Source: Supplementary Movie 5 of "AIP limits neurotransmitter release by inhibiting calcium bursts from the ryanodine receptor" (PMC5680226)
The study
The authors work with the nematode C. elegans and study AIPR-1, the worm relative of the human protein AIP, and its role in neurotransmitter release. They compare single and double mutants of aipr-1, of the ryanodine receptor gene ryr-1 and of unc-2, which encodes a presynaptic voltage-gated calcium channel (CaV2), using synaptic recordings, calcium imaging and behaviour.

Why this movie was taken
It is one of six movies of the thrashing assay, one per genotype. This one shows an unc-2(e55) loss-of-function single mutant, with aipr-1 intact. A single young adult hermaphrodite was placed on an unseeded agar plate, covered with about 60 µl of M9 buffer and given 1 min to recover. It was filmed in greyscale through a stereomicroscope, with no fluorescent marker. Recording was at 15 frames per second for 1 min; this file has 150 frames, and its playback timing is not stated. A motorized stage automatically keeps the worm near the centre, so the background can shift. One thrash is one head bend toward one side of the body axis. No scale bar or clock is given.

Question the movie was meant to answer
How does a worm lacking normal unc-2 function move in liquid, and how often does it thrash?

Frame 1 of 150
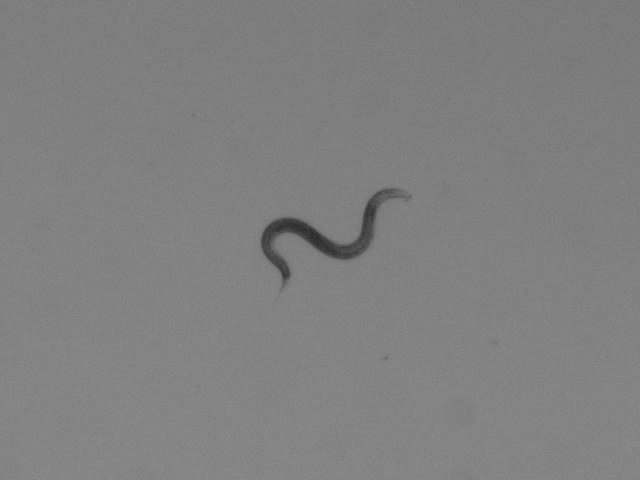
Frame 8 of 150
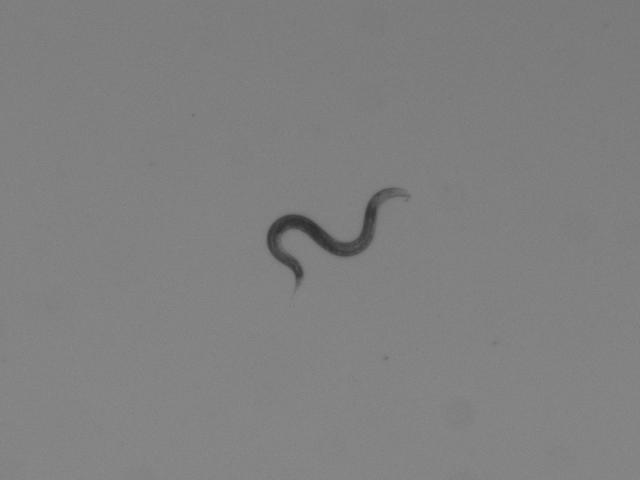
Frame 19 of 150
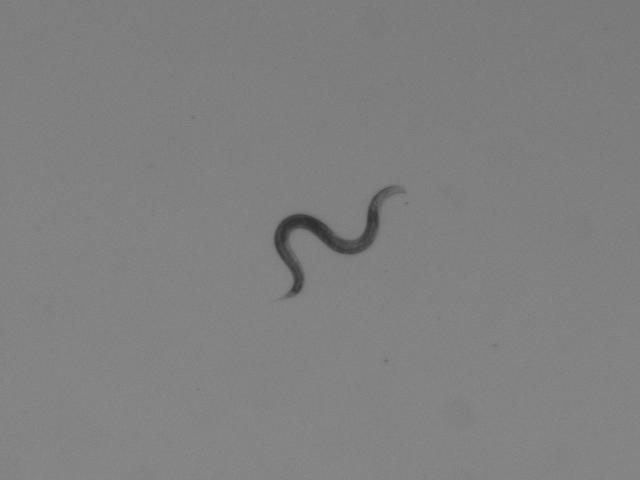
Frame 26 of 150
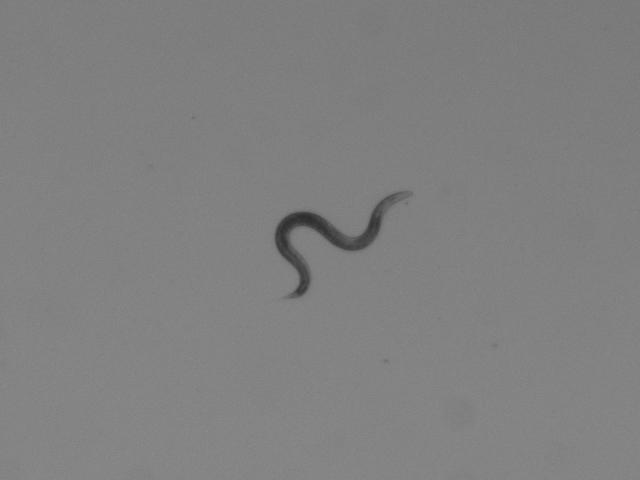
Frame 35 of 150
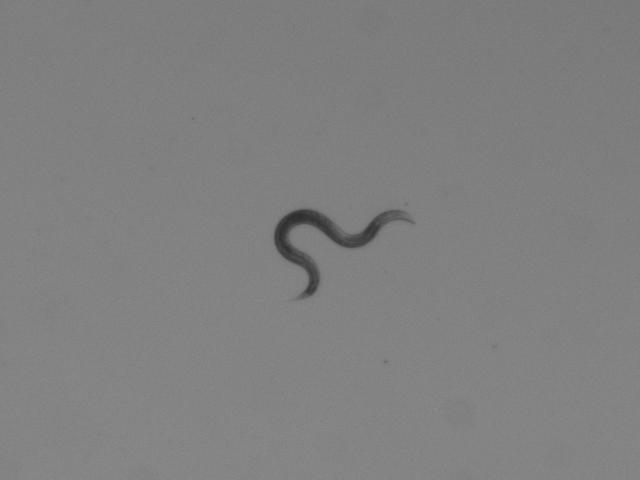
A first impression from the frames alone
A tail-to-head wave kept for the whole 10 s in a worm without UNC-2. The frames show bends that only travel from tail to head: the curve near the tail at frame 1 becomes the arch just behind the neck by frame 150, and two successive tail bends form behind it. Spontaneous reversals in normal worms usually end within a few seconds, and swimming is normally mostly forward. A backward programme lasting the entire clip is therefore unusual. Inference: loss of UNC-2 may bias the command circuit toward AVA and A-type output, or a normal reversal may simply be stretched in time because the rhythm is slow. Counted in cycles rather than seconds, this reversal is only about one cycle long, so the second reading is serious.

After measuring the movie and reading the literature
Slow unc-2 worm reverses for two-thirds cycle
One worm lacking a nerve-terminal calcium channel creeps tail-first for a whole 10-second clip, but so slowly that this is only about two-thirds of one body wave, and it does not show that such worms prefer going backward.

Tests that could not be run come first: only one unc-2 single mutant is available, for 10 s of a 1 min recording, with neither the start nor the end of its reversal. Cause and circuit are therefore untested.

In that one worm (1 of 1) the body wave runs from tail to head throughout. The head is the pale end with the pharynx and the tail ends in a whip. The main bend moves about 0.39 body length headward, followed by two others, and all 15 time windows agree in direction. The body slides backward along itself by 0.30 body length against a background speck, so stage motion does not explain it. The wave is uneven: the foremost bend mostly stands in place and changes sign once, and the main peak nearly stalls after frame 81 while other parts keep shifting.

Time is what makes it look extreme. The wild-type beat at 15 fps reproduces the paper's thrash rate, and stage corrections about every 15 frames fit that time base. In about 10 s the wave advances only 0.64 cycle, at about 0.03 body length per second against 1.5-1.7 for wild type. Deep, short bends with little slip suggest crawling on agar under the buffer, which is inference.

None of the 5 other movies shows a backward wave in scorable frames. One of these is the aipr-1 unc-2 double, so only 1 of 2 worms with unc-2(e55) goes backward, which counts against a general bias, although aipr-1 loss could mask one. An apparent ryr-1 reversal was my tracking error. Backward playback was not settled: one stage-step test favours forward play and two show no clear effect.

The proposed AVA/A-type bias is not supported. Published unc-2(e55) worms reverse less often than wild type on plates. The nearest paper, Gao 2018, finds that reduced UNC-2 weakens the A-type motor neuron oscillator and, in ablated worms, lowers reversal speed and backward propensity; a later paper describes sluggish backward movement in ablated e55 worms. A slow backward wave is expected once a reversal begins. I give an ordinary, time-stretched reversal about 80%, impaired ending 7%, true bias 6%, orientation or playback error 3%. Long-lasting currents spared in e55 leave the impaired-ending reading open.

The source paper's Fig. 4c and the text searched report thrash counts only, and supplement searches found no wave direction. What is new is a single example, and a caution: reversal length in slow mutants should be scored in cycles as well as seconds.

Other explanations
1) Bias toward AVA/A-type output from loss of UNC-2 (first reader). For: this clip is wholly backward. Against: the aipr-1 unc-2 worm is wholly forward, though aipr-1 loss could mask it; intact e55 worms reverse less often than wild type on plates (2.4 versus 6.6 per 3 min); in ablated worms lower UNC-2 activity reduced backward propensity. Those counts are frequency on food, not duration in liquid. About 0.06.
2) Impaired ending of reversals, outlasting wild type even in cycles. For: no end in 10 s; long-lasting rhythmic currents are spared in e55. Against: 0.64 cycle does not require it. About 0.07.
3) Handling or escape reversal after transfer to M9. The 1 min recovery makes this less likely; it is compatible with, and included in, the best explanation.
4) Head-tail confusion or backward playback. Ends are clear; the 5 other files from the same assay play forward swimming, but the direct playback tests were inconclusive. About 0.03.
Unnamed causes: about 0.04.

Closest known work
NEAREST: PMC5780044 (Gao 2018, passages opened). Curvature kymograms of wild type, unc-2(lf) and unc-2(gf), intact and with premotor interneurons and B-type neurons ablated; reduced UNC-2 slows reversal and lowers backward propensity. Same: slow backward waves with reduced UNC-2. Differs: agar crawling, and the stated comparison is in ablated worms. Its figures could not be viewed, so intact e55 reversals may already be drawn there.
PMC8966088 (opened): ablated e55 worms show 'almost sluggish backward locomotion'; long-lasting rhythmic currents spared.
PMC6713474 (opened): e55 reversal frequency 2.4 versus 6.6 per 3 min; unc-2(lf) thrashes 4.8 versus 107 per 30 s. Counts only.
PMC4811018 (opened): low thrashing of unc-2(e55) in liquid; no reversal result in passages read.
PMC7986531 (opened): GABA mutants undulate slowly both ways; not unc-2.
LEFT AS NEW: only the example of an intact e55 worm under buffer reversing for at least 10 s and 0.64 cycle.

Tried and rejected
A first kymograph suggested a backward bout in ryr-1 (frames 68-110); the worm crosses itself there and tracking swapped its ends, and re-orienting by head brightness removed it. The first aipr-1 segmentation failed and was redone. The 2D Fourier direction score was unreliable where ends swapped and was replaced by gradient flow. Backward-playback tests were inconclusive: one favoured forward play, two showed no clear effect. A check gave no output and was rerun.

